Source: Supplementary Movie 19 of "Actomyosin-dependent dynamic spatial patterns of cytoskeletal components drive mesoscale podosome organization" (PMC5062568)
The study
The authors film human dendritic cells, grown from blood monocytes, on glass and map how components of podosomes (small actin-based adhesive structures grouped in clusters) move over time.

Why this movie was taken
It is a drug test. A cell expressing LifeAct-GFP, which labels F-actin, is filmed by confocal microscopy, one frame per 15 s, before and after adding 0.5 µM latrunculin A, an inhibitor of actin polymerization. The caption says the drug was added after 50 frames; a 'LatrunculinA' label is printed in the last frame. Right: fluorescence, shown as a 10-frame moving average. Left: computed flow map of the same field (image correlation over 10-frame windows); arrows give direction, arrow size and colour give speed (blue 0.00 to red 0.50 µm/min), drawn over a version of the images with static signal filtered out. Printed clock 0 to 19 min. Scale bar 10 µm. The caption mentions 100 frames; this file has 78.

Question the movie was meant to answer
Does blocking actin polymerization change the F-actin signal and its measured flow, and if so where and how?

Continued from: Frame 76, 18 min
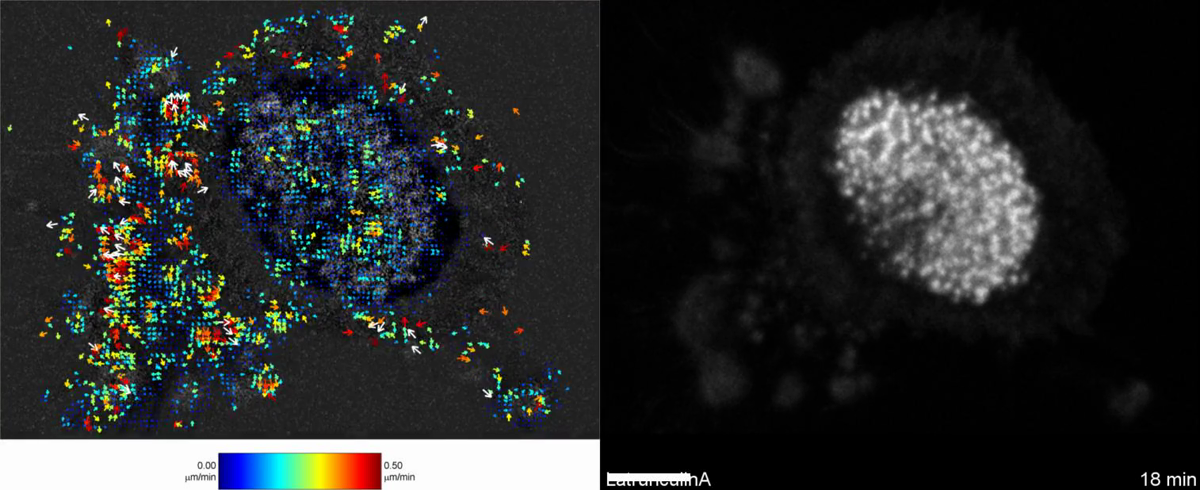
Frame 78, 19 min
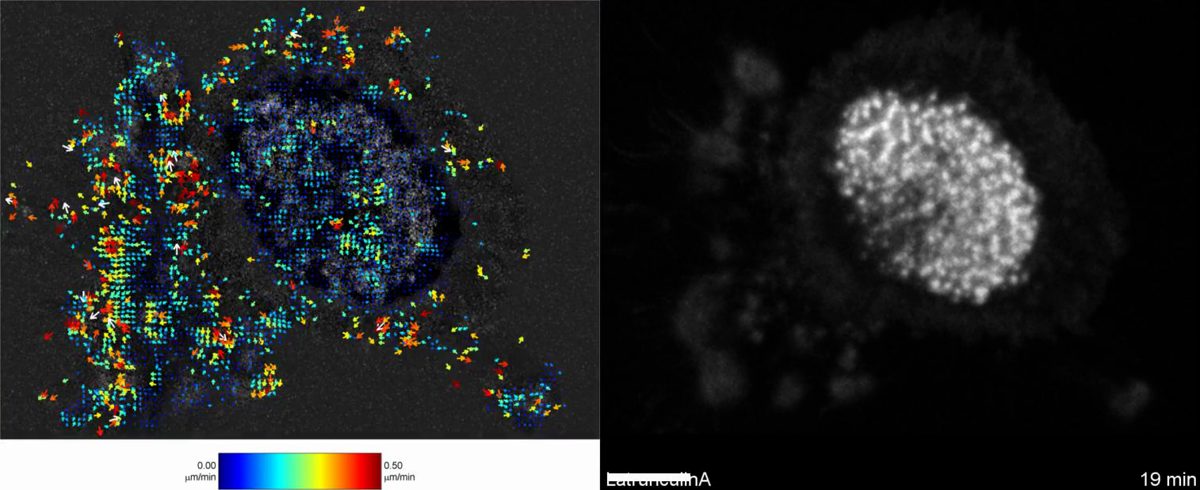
Under latrunculin A, the cell has nearly settled into its depleted state: over this last half minute the podosome cluster keeps its outline and the LifeAct-rich cores their places, so the shrinkage seen by 18 min does not visibly continue. Cluster flow stays mostly slow, apart from a small, moderately fast patch toward the lamella-facing end. Cores and remnants brighten by a few per cent together, which again suggests focus or display more than recovering F-actin.

In the fringe, the rounded foci hold their positions while the outer strip slows from beyond the top of the scale to mostly intermediate speeds. Its arrows still largely share one direction, away from the cell body, continuing the outward shift that began before 16 min. Remnants may be relaxing outward, although correlation in such dim actin could mislead.

Overall, the thin outer networks lost about 70 to 80% of their LifeAct signal and cluster flow slowed, whereas dense cores were more resistant but not spared: about a third fewer can be resolved than just after the drug. This fits cores turning over more slowly or being better protected, and flow depending on polymerization. In other dendritic cells, cytochalasin D also reduces F-actin flow speed (PMC10202956). Bleaching is a weak explanation for the dimming, because the signal held steady for the untreated ten minutes.

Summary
This human dendritic cell holds the glass through a cluster of hundreds of LifeAct-rich podosome cores, surrounded by a thinner actin network: a lamella, a fringe of fine bundles and a tail-like extension. In other work, continual polymerization and myosin tension keep such cores moving.

From 0 to 10 min, untreated, the cluster stayed in place while its borders advanced and withdrew by 1 to 2 µm. Its flow was a mosaic of mixed directions. Actin in the fringe, and from about 3 min in the lamella, drifted toward the cell body at roughly 0.1 to 0.2 µm/min, weakening in parts of the lamella by 9 min.

In the first treated image, lamella, fringe and tail had lost about 40% of their LifeAct, the cluster only about 4%. Cores stood out as the haze between them thinned, fast cluster flow nearly vanished and inward lamellar drift stopped. By 14 min few fringe bundles were detectable, rounded lobes had appeared there and some cores had joined into chains. From 14 to 18 min remnants in the fringe and tail gathered into foci, and the cluster shrank by about a sixth, most on its lower fringe-facing flank. By 19 min about a third fewer cores were resolved, some lost and some merged, with mostly slow flow.

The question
Largely answered for this cell. F-actin signal and measured flow both changed after latrunculin A, but unequally by region. The thin outer networks eventually lost 70 to 80% of their LifeAct, the cluster about a quarter at most. Fast flow fell from about a tenth of the cluster to about one per cent in one step; a different cell given cytochalasin D in the companion movie shows a similar step. Flow in the fringe did not simply stop: it turned outward and then slowed, probably displaced remnants, though correlation in dim actin is unreliable.

The steady signal before the drug argues against bleaching, and sharper cores beside a dimmer periphery argue against defocus or rescaling at that step. The late, uniform brightening after 17 min may be focus or display. Images before and after the drug were evidently averaged separately, so they do not mix; however, the first treated image pools about 2.5 minutes and the clock skips the join, so onset cannot be timed. Cluster flow also wanes slowly in an untreated cell from the same study, so the late decline alone proves little. This is one cell without vehicle control or washout; causation is likely, not proven.

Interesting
First, the cluster stayed within its untreated size range until about 14 min, then shrank below it. Cores faded mainly on one flank and merged into chains at another. Local core loss, residual myosin pull or both could explain this; confidence in the shrinkage is fairly high, in the mechanism low. Test by tracking cores with labelled myosin IIA, with and without blebbistatin.

Second, fringe actin became rounded lobes and then foci near the former bundles, with a similar clump in the tail. They could be collapsed filaments, a cell edge rounding up, or membrane blebs. I am fairly sure they form, unsure what they are. A membrane marker with phalloidin staining, or electron microscopy, would distinguish them.

Third, surviving cores held their places more steadily after the drug than before: about 70% could be matched over 2 to 3 min, against about 40% over 2.5 to 4 min untreated. Polymerization may drive core rearrangement as well as core growth. Confidence is moderate, because untreated haze makes cores harder to follow. Unaveraged tracking, photobleaching recovery and a vehicle control would test this.

